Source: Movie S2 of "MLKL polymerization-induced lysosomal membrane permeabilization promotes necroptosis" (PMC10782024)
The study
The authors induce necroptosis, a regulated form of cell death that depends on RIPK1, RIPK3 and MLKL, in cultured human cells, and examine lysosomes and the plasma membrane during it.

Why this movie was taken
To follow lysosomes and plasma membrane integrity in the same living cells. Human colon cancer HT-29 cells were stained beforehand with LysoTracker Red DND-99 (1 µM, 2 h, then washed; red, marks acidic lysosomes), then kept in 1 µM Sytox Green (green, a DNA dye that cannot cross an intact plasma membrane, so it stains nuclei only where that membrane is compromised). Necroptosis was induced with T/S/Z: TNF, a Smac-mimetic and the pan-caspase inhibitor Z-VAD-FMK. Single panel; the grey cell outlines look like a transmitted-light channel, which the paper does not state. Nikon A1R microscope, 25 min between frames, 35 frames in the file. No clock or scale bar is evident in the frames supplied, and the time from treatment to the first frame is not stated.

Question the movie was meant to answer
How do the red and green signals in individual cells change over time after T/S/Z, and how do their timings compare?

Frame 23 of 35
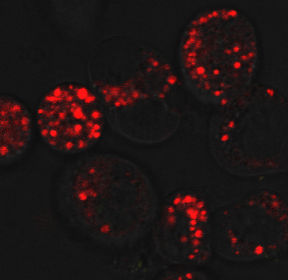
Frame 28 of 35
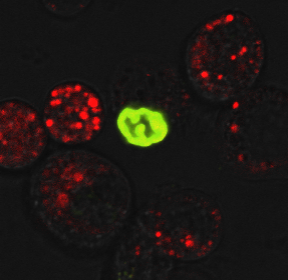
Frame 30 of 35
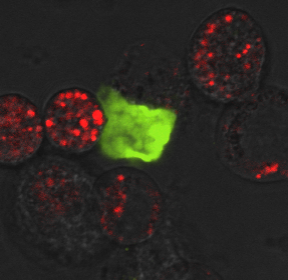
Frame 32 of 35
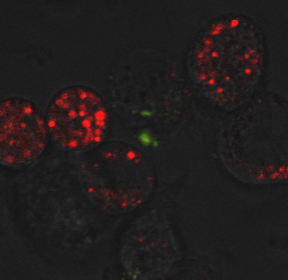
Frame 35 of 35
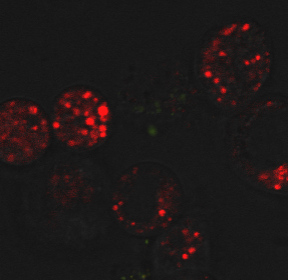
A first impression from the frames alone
Spilled DNA spreads and then vanishes, leaving a death with little lasting Sytox signature. Frames: the stained nucleus becomes an angular sheet in frame 30, dims and blurs in frame 31, is two small patches in frame 32 and only specks by frame 35. Sytox stays in the medium. Inference: nuclease digestion, possibly helped by released lysosomal DNase, or dispersal removes the DNA; a focus change is possible because the transmitted image brightens in frames 30-31. If general, endpoint Sytox counts would miss early deaths, and Sytox-negative ghosts could be wrongly called intact.

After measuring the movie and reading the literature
Dead cell's spilled DNA leaves view within hours
In one dying colon-cancer cell, the only one in the movie that stained brightly, the nucleus spread to about twice its area and was almost gone from the imaged slice 75-100 minutes later, but the movie cannot show whether the DNA was digested, scattered or moved out of focus.

First, what is missing. This is one death, 1 of 1 bright Sytox-positive cell. There is no z-stack, no nuclease inhibitor and no other movie with a DNA dye. The cause cannot be tested here.

What is seen is clear. Necroptotic cells burst, and Sytox Green then lights their nuclei. Here the lit nucleus appears at frame 28, spreads from 1,856 to 4,313 pixels by frame 30, frays in frame 31 and is reduced to small pieces in frame 32. Green falls about 98% in the 75 minutes from frame 29 to 32 and more than 99% by frame 34. Bright frames are clipped, so this is a minimum. The angular shape is already present at frame 29, one frame earlier than first reported.

Bleaching and display scaling do not explain it: debris and granule green persist, and the left neighbour's red falls only 16%. Focus is harder. The left neighbour keeps its lysosome pattern over frames 30-33 (match 0.69), as well as in earlier frames, which argues against a large uniform shift. Against that reading, transmitted light changes at frames 30-31, the left match dips to 0.36 at frame 30, the top-right match falls to 0.19 at frame 32, though it did so at frame 17 too, and a big neighbouring cell blurs out of plane as a motile cell moves over it. The DNA could have been pushed out of the slice.

The proposed digestion, perhaps by lysosomal DNase, is untested. The paper's population data limit its reach. Whole-well Sytox rises to about 77% at 18 hours, while survival is about 20%. Loss as fast as in this cell would leave about 1%, and even a 10-hour lifetime would need more deaths than there are cells. These figures rest on a curve read by eye and on Triton-lysed wells whose timing is not stated. Break-up and dispersal out of one slice, perhaps with partial cutting, fits best, at about 50%; displacement or focus 25%; full digestion 22%. Evidence for digestion is the last piece fading in place, under 1% of the signal.

The warning about endpoint counts is not supported for the paper's whole-well assay. It remains an untested possibility for confocal or object-based counts.

The paper does not report the loss; Fig. 1b stops at frame 28. The nearest known work is PMC4649531, SYTOX-stained chromatin released from lysing HeLa cells; dissolution of necrotic DNA by serum nucleases is also known. What is left as new is one cell's time course.

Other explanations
1. Complete digestion in place by serum or released lysosomal nuclease, about 22%.
For: dimming and fraying; the last piece fades in place over 33-34 while ghost granules keep their pattern (0.67-0.77 against 0.22-0.32 for background); 10% FBS medium; serum nucleases dissolve necrotic DNA.
Against: whole-well Sytox does not fall; no nuclease was tested; nothing singles out lysosomal DNase. DNase II prefers acid pH (established knowledge).

2. Intact mass displaced in z, or focus shift, about 25%.
For: the big neighbouring cell blurs out of plane over 31-33 and a motile cell moves over its position; the motile cell's lysosomes approach the DNA, about 30 to 6 px over 28-31 (window clipped at y=140, approximate); transmitted light brightens at 30-31 and texture halves in several cells by 33; top-right red pattern matches poorly at 31-32 (0.19); left-neighbour match dips at 29-30 (0.36); ghost granules do not beat background at 31-32 (0.46 against 0.49).
Against: the 0.19 is not unique, it also occurs at 16-17 with no green event. The left neighbour's match is 0.73-0.77 over 30-33, and 0.69 for 30 to 33, as high as or higher than most earlier gaps; its lysosome sharpness is steady (0.62-0.70). The mass was already fraying at 31. A local z displacement remains possible.

3. Bleaching or display rescaling, about 3%.
Left-neighbour red does decline, 41.8 to 35.0 over frames 28-35 (16%), far too little for a 99% loss. Debris and granule green persist.

4. Missed frame or splice: not supported, neighbouring lysosomes are continuous over the loss.

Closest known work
Nearest: PMC4649531 (opened, passages). Live SYTOX imaging of HeLa cells that swell, rupture and release genomic DNA over hours; released DNA is further fragmented; added DNase I lowers release. Same: lytic death, SYTOX, spilled chromatin. Differs: caspase-dependent and blocked by zVAD; it says nucleosome release in necroptosis was not yet reported (2014).
- PMC8323900 (opened, passages): states, citing earlier work including Napirei 2004 (not opened), that serum nucleases dissolve DNA in and expelled from necrotic cells. Differs: no live necroptosis imaging.
- PMC5670218 (opened in part): RIPK1/MLKL-dependent neutrophil necroptosis releases NET-like DNA. Differs: neutrophils, particles; no later loss in the part read.
- PMC9959986 (opened, passages): time-lapse of SYTOX-stained DNA-histone structures degraded by DNase I or serum, with detachment. Differs: synthetic chromatin.
What is left as new: only the time course, spread then loss within 75-100 min, in one T/S/Z-treated HT-29 cell. Ten title-and-abstract searches found no such description, which is weak evidence of absence.

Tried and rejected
- Bleaching or rescaling: rejected, although red does fall 16%.
- Large uniform focus shift: unlikely. Local z displacement: not rejected.
- My earlier use of the top-right 0.19 match as a sign of unusual disturbance: weakened, the same value occurs at 16-17.
- The 28-29 rise as DNA gain: rejected, clipped.
- Hull area of the left neighbour as a focus test: segmentation failed, discarded.
- Ghost-granule matching before frame 33: not clearly above background, not used.
- General loss of Sytox from dead cells: contradicted for whole wells.
- The large lower-left cell as a Sytox-negative ghost: it blurs out of plane with faint red later, so death cannot be inferred.

